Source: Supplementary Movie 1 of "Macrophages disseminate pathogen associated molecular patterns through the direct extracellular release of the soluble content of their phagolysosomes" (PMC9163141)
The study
The authors feed labelled microbes or test particles to primary macrophages grown from mouse bone marrow, and follow single phagosomes (the compartments holding engulfed cargo) by live imaging.

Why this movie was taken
It is part of the basic description of pH inside individual phagosomes. The macrophages have engulfed paraformaldehyde-fixed Staphylococcus aureus carrying three dyes: CFSE (green, brighter near neutral pH and dim in acid), pHrodoSE (red, brighter in acid) and AF647SE (magenta, a reference meant to be insensitive to pH). Four panels: brightfield top left, AF647SE top right, CFSE bottom left, pHrodoSE bottom right. White arrows point into the three fluorescence panels; what they mark is not stated in the text available. The matching figure was taken on a confocal microscope at 37 °C, 45 min to 3 h after phagocytosis. The clock runs from 00:00 to 00:07, probably hours:minutes (so about 7 min), as in another movie of the set. Scale bar 5 µm.

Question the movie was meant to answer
How does the pH around individual engulfed bacteria behave over time, and is it the same for all of them?

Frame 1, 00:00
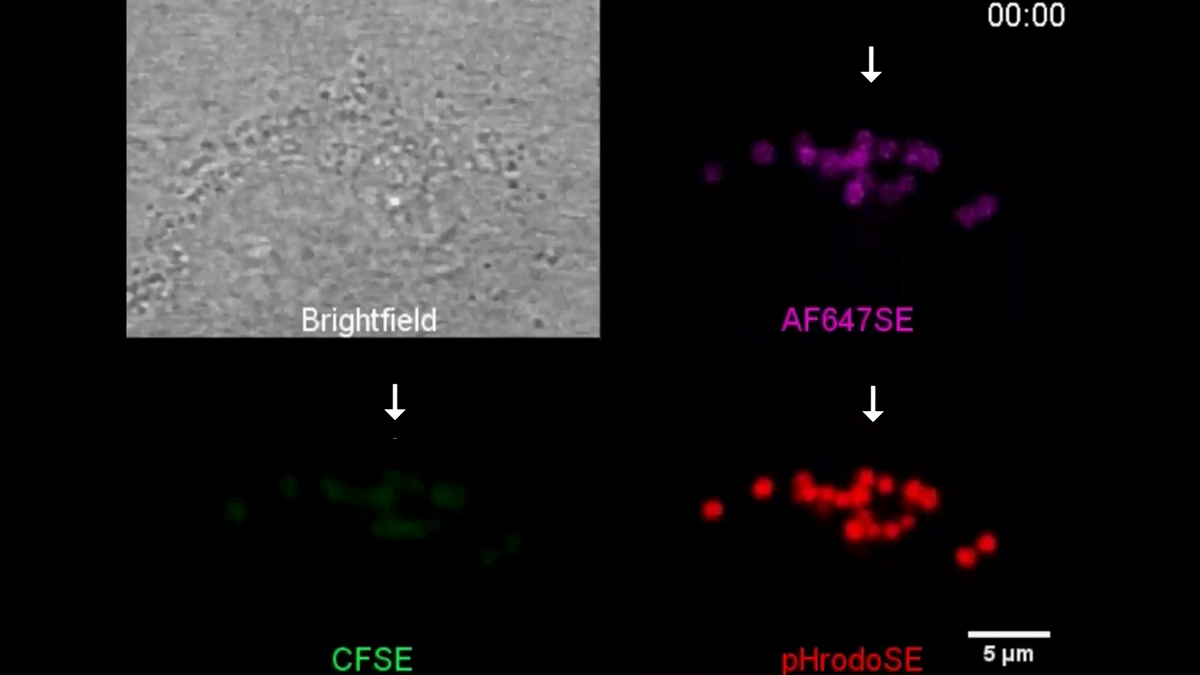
This bone-marrow-derived macrophage has already taken up roughly twenty cocci and holds most of them in acid. Nearly every bacterium shines strongly with pHrodoSE while its CFSE is barely detectable, and AF647SE confirms that dye-labelled cargo is present at the same sites.

In macrophages generally, a new phagosome starts near neutral, then fuses with endosomes and lysosomes. The V-ATPase pumps protons into it, opposed by proton leak and limited by counter-ion flow. The resulting acid activates lysosomal hydrolases and helps kill and digest prey. Because these *S. aureus* are fixed, they cannot actively resist, so any pH change should come from the host compartment, for instance from altered pumping, fusion or membrane leakage. The experiment asks whether each phagosome holds its low pH steadily, and whether neighbours behave alike.

Most cocci lie in a crowded group, with a few outlying singles and a pair, probably among the granular organelles that brightfield shows bordering a smoother region, possibly the nucleus. The frame cannot show whether touching cocci share a phagosome. Their pHrodoSE differs modestly, but so does AF647SE, so dye load or focus could explain this. The bacteria beneath the arrows look as acidic as the rest.

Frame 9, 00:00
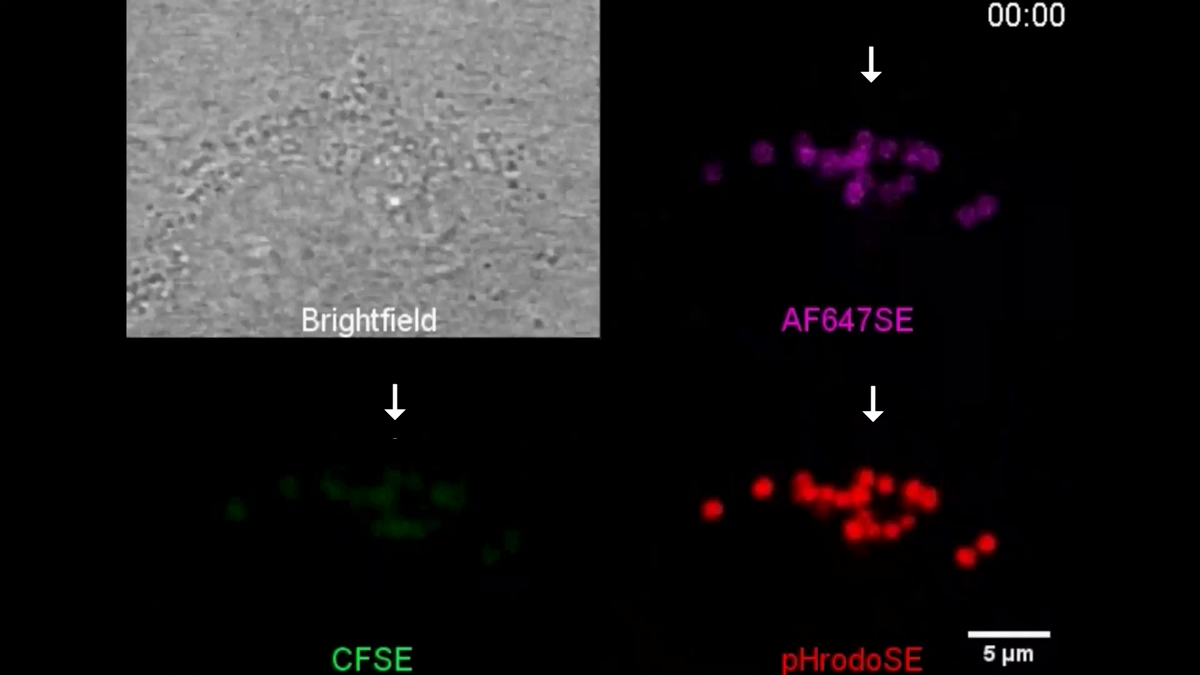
The phagosomes show no detectable change: every coccus keeps its place, its strong pHrodoSE and its very faint CFSE, and AF647SE is steady too. The bacteria beneath the arrows remain as acidic as their neighbours.

This says little yet about how stable the pH is. The clock has not advanced and even the brightfield granules have not shifted, so these frames probably repeat a single acquisition, and the tiny CFSE differences are no more than video noise. The useful point is the baseline. A phagosome that lost its acid later should show CFSE rising and pHrodoSE falling on the same bacterium while AF647SE holds. A coccus drifting out of focus should instead dim in all three dyes.

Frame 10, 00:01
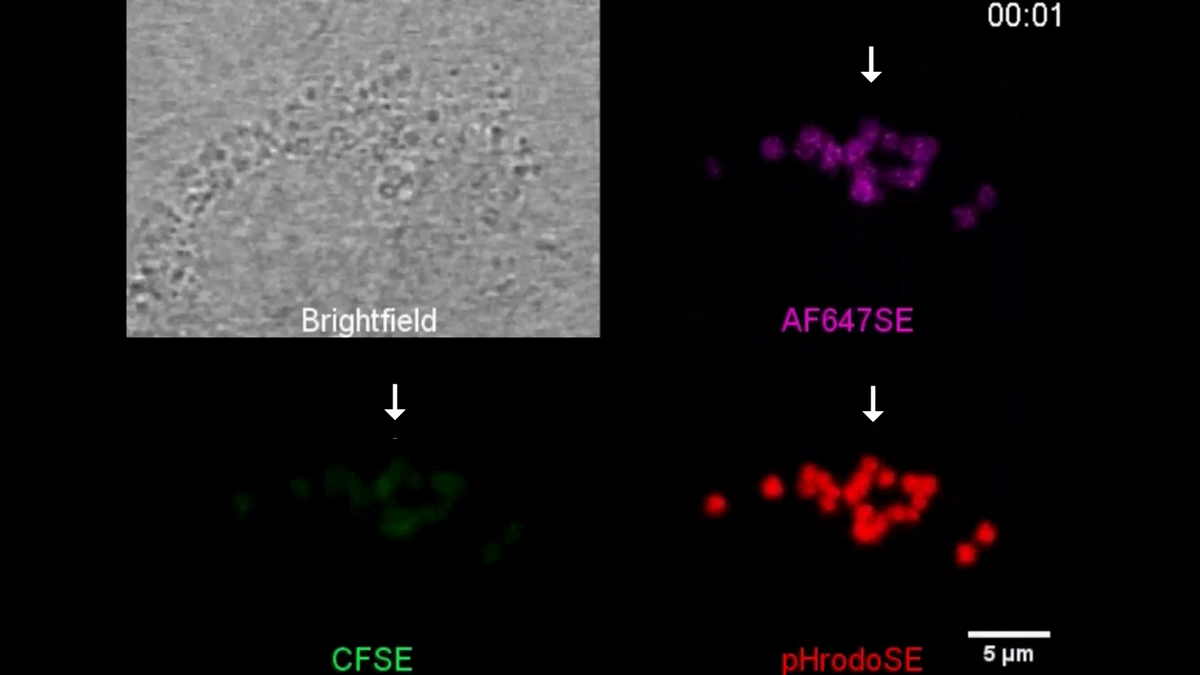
The macrophage is now shifting its phagosomes about while keeping them acidic. Over this clock step, the cocci move by roughly 0.3–0.9 µm, and not all in the same direction: an outlying single moves toward the main group, while the members of the distant pair shift by different amounts. Whole-cell or stage drift therefore cannot explain everything. In macrophages, dynein and kinesin carry phagosomes along microtubules, so motor transport and jostling by neighbouring organelles are probable causes. The central cocci now border a dark gap more completely, but this need not mean that they share a compartment.

pHrodoSE stays strong and CFSE faint, including beneath the arrows. CFSE is slightly clearer in the lower group, but pHrodoSE and AF647SE also look stronger there, which fits bacteria overlapping or entering focus better than acid loss. AF647SE weakens by about a quarter on the outermost coccus and one member of the pair while their pHrodoSE holds, so the reference dye is not perfectly steady, perhaps because of focus.

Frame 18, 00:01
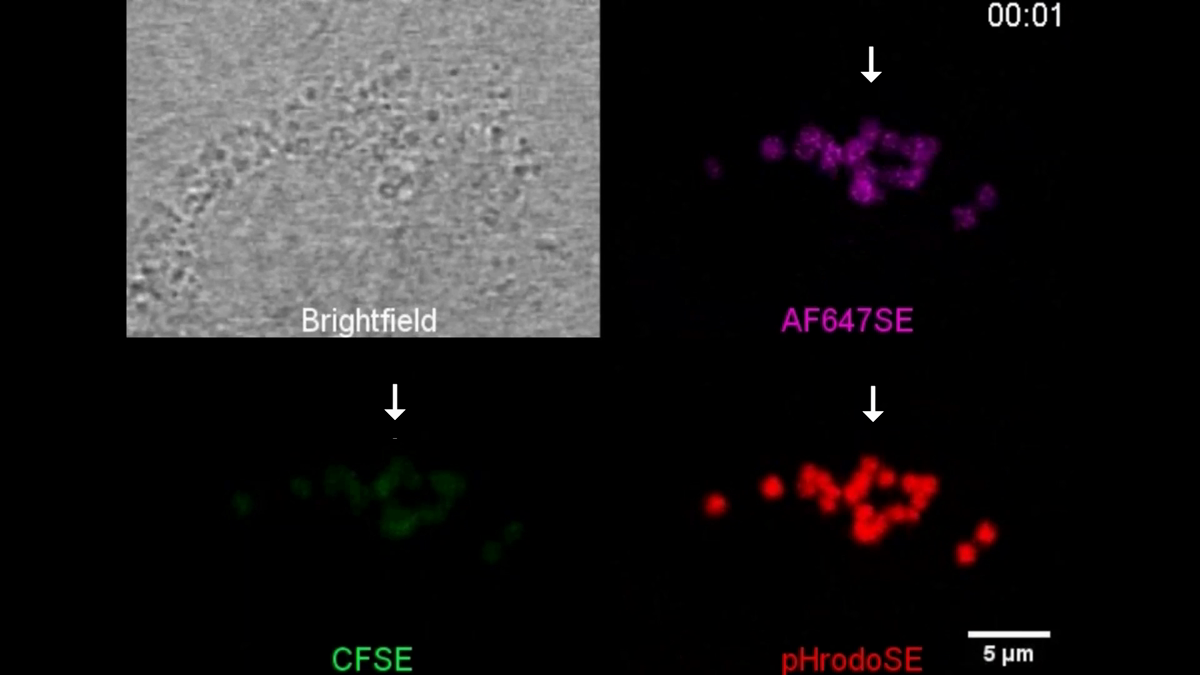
The phagosomes show no detectable change: each coccus keeps its place, its strong pHrodoSE and its very faint CFSE, including beneath the arrows. The clock stays at 00:01 and the brightfield granules are also fixed, so this is probably the same acquisition repeated. It is not independent evidence that the pH is stable.

If the macrophage is sampled only about once a minute, the earlier shifts are net displacements. They cannot separate steady motor-driven runs from back-and-forth jostling, and a brief pH swing between samples would be missed.

The outermost coccus does help with the earlier puzzle about AF647SE. Its reference signal is much weaker than its neighbour's, yet its CFSE and pHrodoSE are both comparable to that neighbour's. A pH difference should push those two dyes in opposite directions, so a lower AF647SE load or a focus difference between channels is likelier. However, pHrodoSE looks close to its display ceiling, so small acidity differences could be hidden.

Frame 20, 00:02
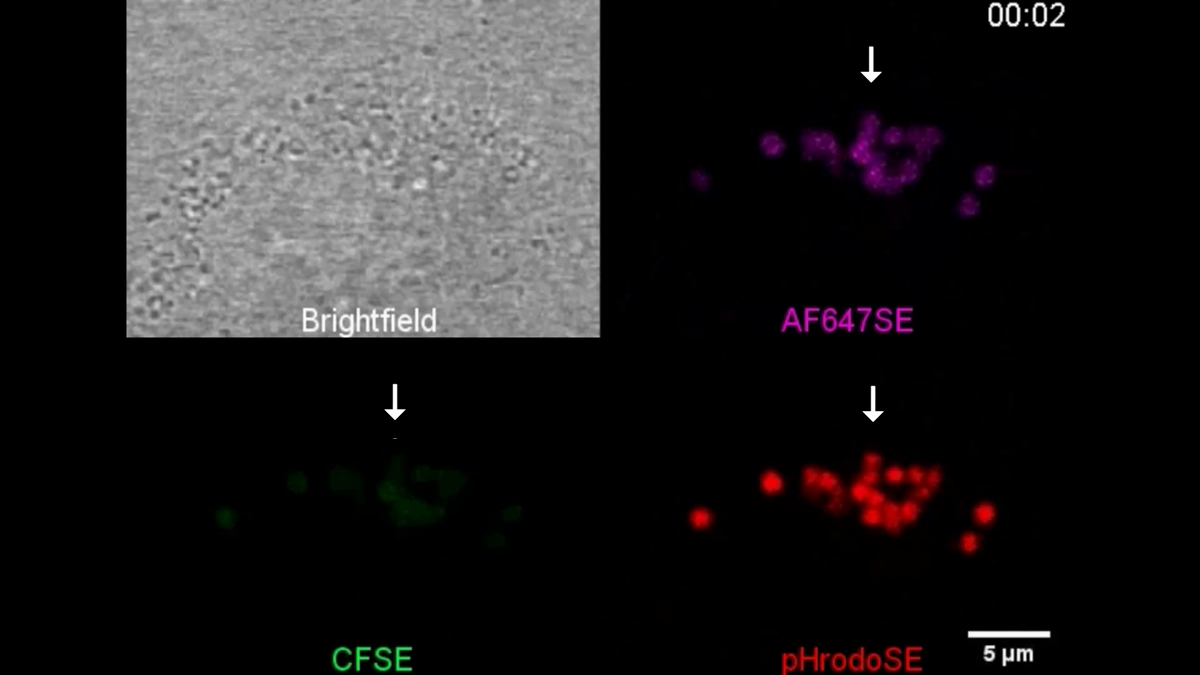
The macrophage keeps moving its phagosomes and rearranges the crowded group, with no clear sign that any of them loses acid. The outermost coccus travels about 1.3 µm away from the group while its nearest neighbour barely moves. The distant pair shifts the opposite way by unequal amounts, so its two bacteria separate slightly. Such independent movement suggests these outliers sit in separate phagosomes, probably moved by microtubule motors or pushed by the organelles that brightfield shows rearranging. The lower central cocci also spread and shift, which suggests the dark gap is a changing space between bacteria rather than a fixed structure.

pHrodoSE fades most in the lower part of the small cluster beside the main group. AF647SE weakens there too and CFSE does not rise, so bacteria leaving the focal plane is likelier than alkalinisation. The two cocci beneath the arrows show the same pattern: pHrodoSE drops by nearly a third, but AF647SE falls a little and CFSE falls as well. Dim pHrodoSE alone is therefore not evidence of acid loss. The outermost coccus has slightly clearer CFSE, but its pHrodoSE stays strong and its AF647SE is also a little clearer, so this is not convincing acid loss.

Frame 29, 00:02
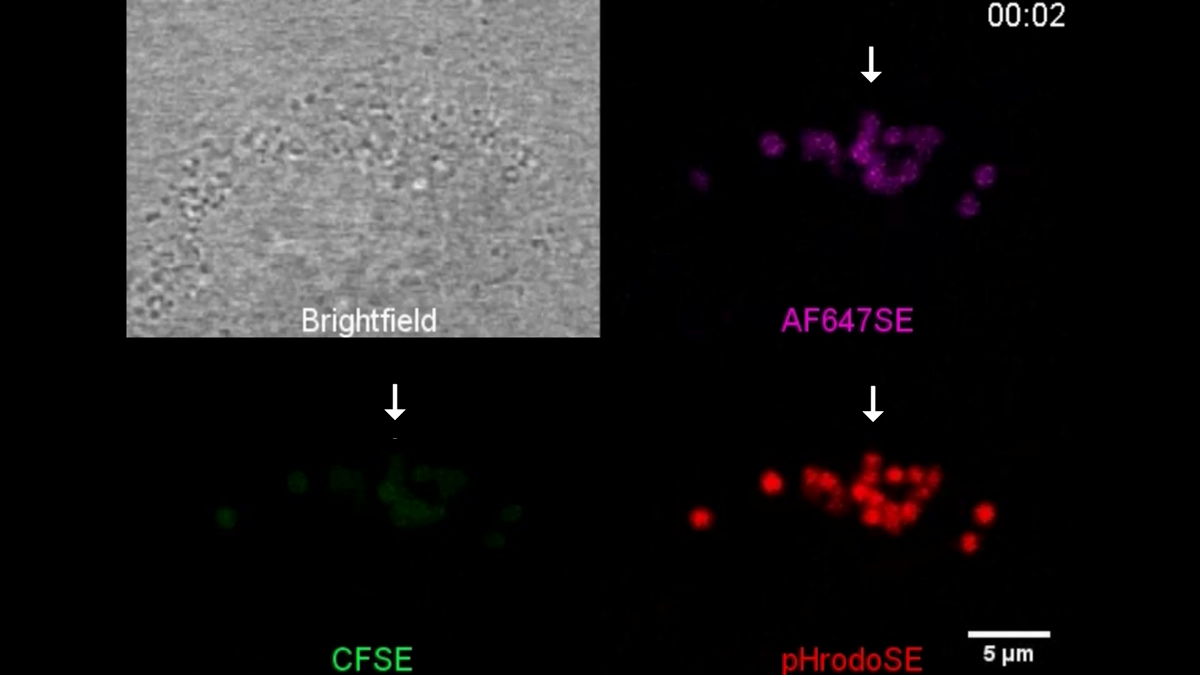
The phagosomes show no detectable change: every coccus, including those beneath the arrows, keeps its place, strong pHrodoSE and faint CFSE. The brightfield granules are just as fixed, so this is probably the 00:02 acquisition still being held. The outermost coccus therefore gives no new evidence on whether its slightly clearer CFSE is the start of a trend.

The held image does show how the dyes limit the reading. Fluorescein dyes such as CFSE typically lose most of their fluorescence as pH falls through about 6.5 to 5. With CFSE this faint and pHrodoSE near its display ceiling, these compartments are probably well acidified, but two phagosomes at, say, pH 5 and 4.5 could look alike. The display is better suited to revealing a large loss of acid than small differences between already acidic phagosomes, so their similar appearance does not prove that they share one pH.

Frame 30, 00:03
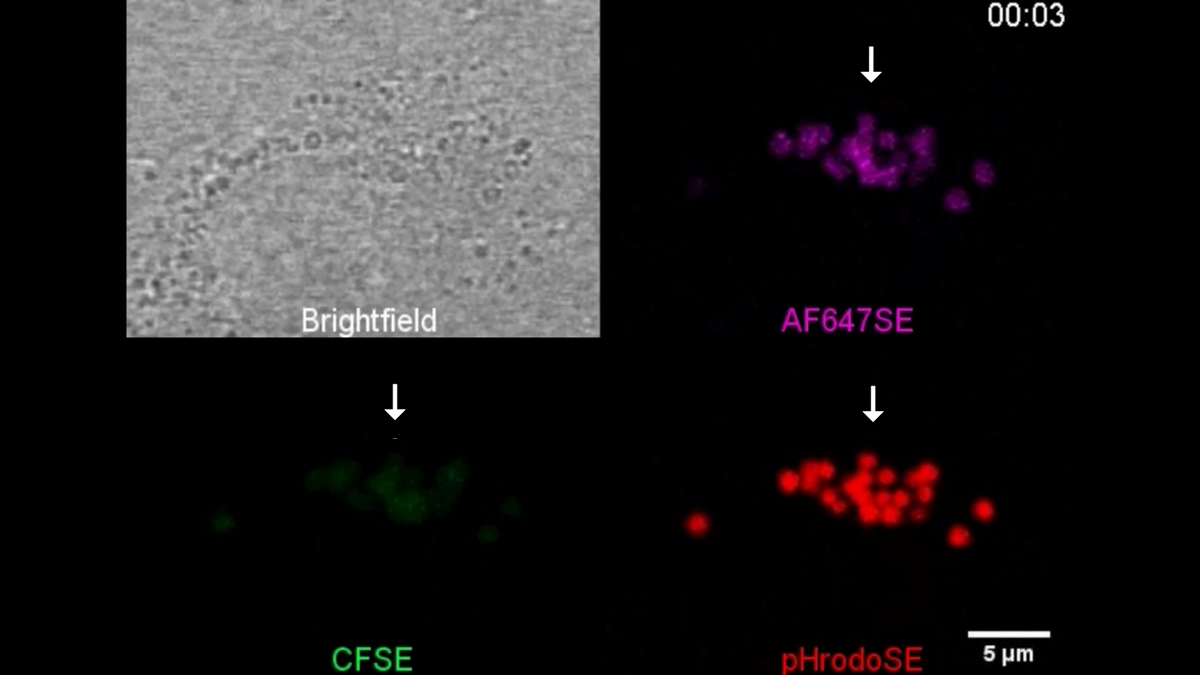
The macrophage keeps shuffling its phagosomes, and all of them still look acidic. The single coccus nearest the main group moves about 1 µm to meet the small cluster, while the outermost one shifts only about a third of that. One member of the distant pair moves inward while its partner barely moves. This uneven traffic still fits separate compartments carried by motors or pushed by the rearranging granules. Cocci now sit within the former dark gap, so it was not a fixed structure.

The lower bacteria of the small cluster regain strong pHrodoSE as their AF647SE becomes clearer. Such a quick joint recovery supports the earlier reading that they had left focus rather than lost acid, although re-acidification between samples is not excluded. The outermost coccus also shows no continuing CFSE rise: its CFSE is slightly fainter and its AF647SE nearly gone, while pHrodoSE stays fairly strong. The two cocci beneath the arrows regain about a third in pHrodoSE, and their CFSE also returns to its earlier faint level. Dyes rising together fit a return to focus, with no sign of alkalinisation.

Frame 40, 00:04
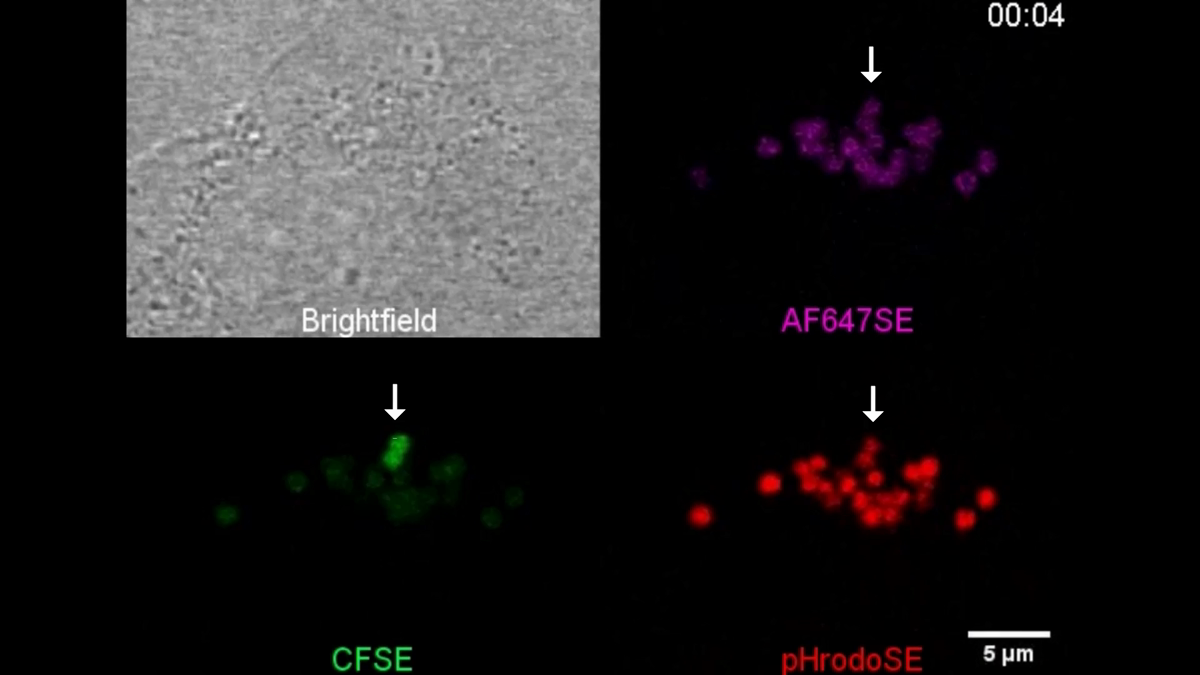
One phagosome, or two touching ones, appears to have abruptly lost much of its acid while its neighbours kept theirs. Beneath the arrows, two adjoining cocci now shine about six times brighter in CFSE than at 00:03. Their pHrodoSE falls by more than a third, but their AF647SE falls almost as much, so that dimming could be mostly focus. The CFSE rise is the firm evidence: losing focus would dim CFSE, not brighten it. Their joint switch suggests a shared compartment, although no membrane is labelled.

The change came within about one clock minute. A sudden proton leak, a brief opening that lets in more neutral fluid, fusion with a less acidic compartment or stalled pumping could cause it. In another macrophage line, blocking the V-ATPase raised phagosomal pH by about 0.5 unit per minute (PMC6134096), so stalled pumping alone might give a smaller rise in this time, but the dyes are not calibrated. Fixed bacteria cannot drive the change actively. A column of two cocci already lay at this site at 00:03 and has moved about 1 µm outward, as the distant pair also did, so newly arrived cargo is unlikely.

Several outlying cocci also gain up to almost twofold in CFSE without clear pHrodoSE loss. A small shared rise fits a change across the CFSE channel better than many phagosomes losing acid at once. The lower central cocci dim in pHrodoSE and AF647SE with no CFSE rise, which fits focus. Large pH change therefore looks local.

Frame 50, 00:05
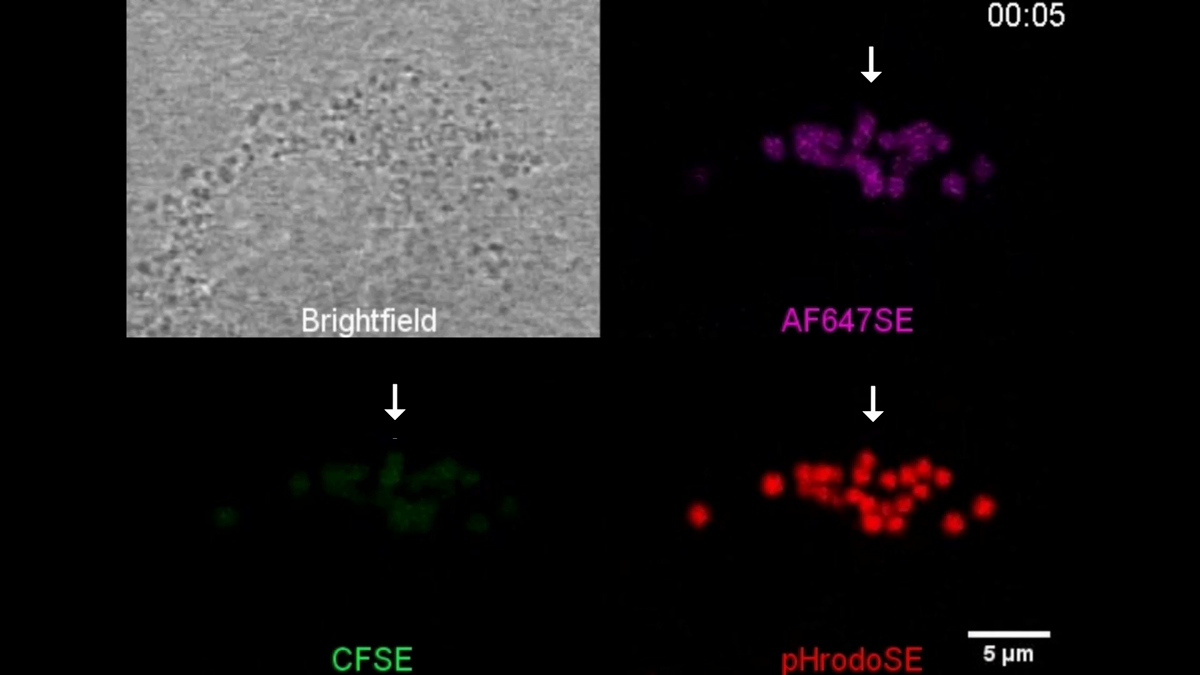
The phagosome beneath the arrows appears to have regained its acid within about one clock minute. The same short column of two cocci, now about 1 µm closer to the group, loses over three-quarters of its CFSE and again looks like its neighbours. pHrodoSE recovers by about half, but AF647SE rises by about a third too, so much of that gain could be a return to focus. The CFSE fall cannot be explained this way, because returning to focus should brighten it. Bacteria exchanging places out of plane cannot be wholly excluded, because the brightfield view also changed.

Such quick recovery argues against a lasting rupture. Probably the V-ATPase pumped protons back once a brief leak or opening resealed, or once pumping resumed; fusion with acidic lysosomes could have helped. Macrophage phagosomes stretched by growing fungi show similar brief pH flashes, attributed to membrane tears that are repaired (PMC6134096), although fixed cocci do not grow and would need another trigger. Never-acidified cargo is a poor fit, since the column was already acidic at this site before the flare.

The lower central cocci also regain pHrodoSE together with AF647SE, without a comparable CFSE swing, which supports refocusing there. Thus one compartment probably lost and restored acidity while its neighbours stayed acidic.

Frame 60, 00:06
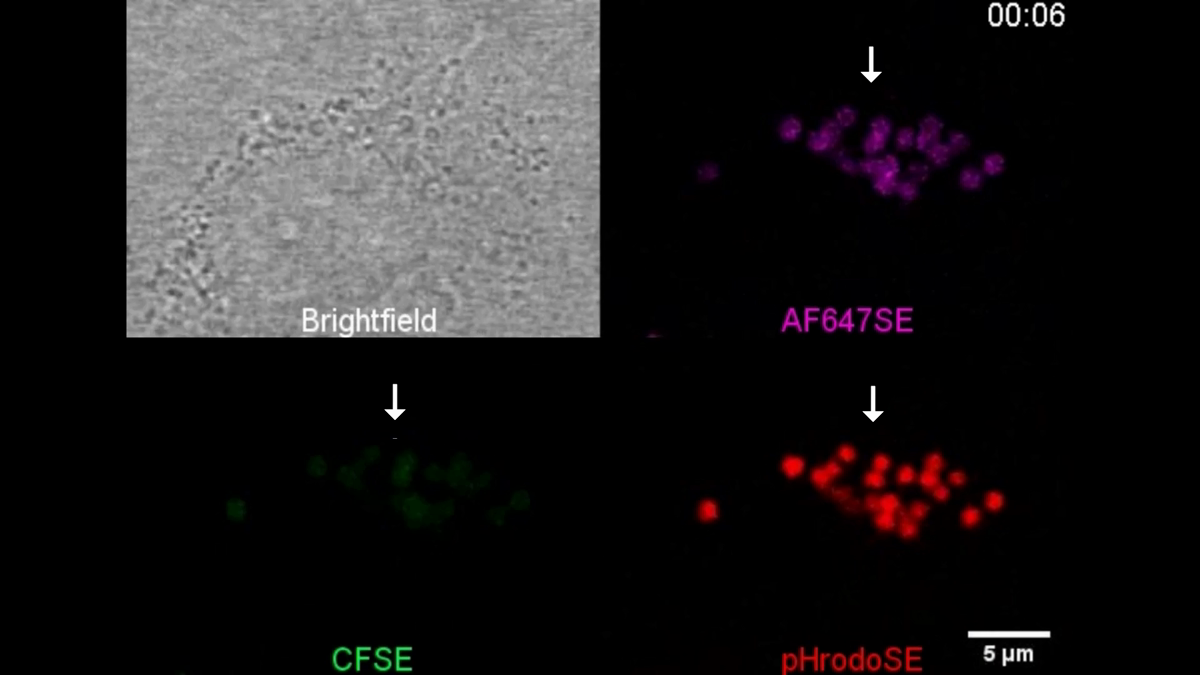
The phagosome beneath the arrows is holding its regained acid. Its short column of cocci keeps its form in AF647SE and remains bright with pHrodoSE, while CFSE stays faint, with no return to the 00:04 flare. A second acidic reading makes sustained recovery more likely than a chance sample. It fits V-ATPase pumping matching or exceeding proton leak across a membrane that is again tight, although brief swings between samples would be missed.

The macrophage's whole load of cocci also shifts the same way by about 0.5–1 µm, so cell or stage drift probably contributes. Local transport or jostling adds to this: the single nearest the small cluster moves almost 2 µm, and the cluster loosens. Its lower members dim in pHrodoSE and AF647SE without a CFSE rise, as they did at 00:02, so leaving focus is likelier than alkalinisation. The altered brightfield granules fit a focus shift too. So far, only the arrowed compartment has shown a convincing acid loss and recovery.

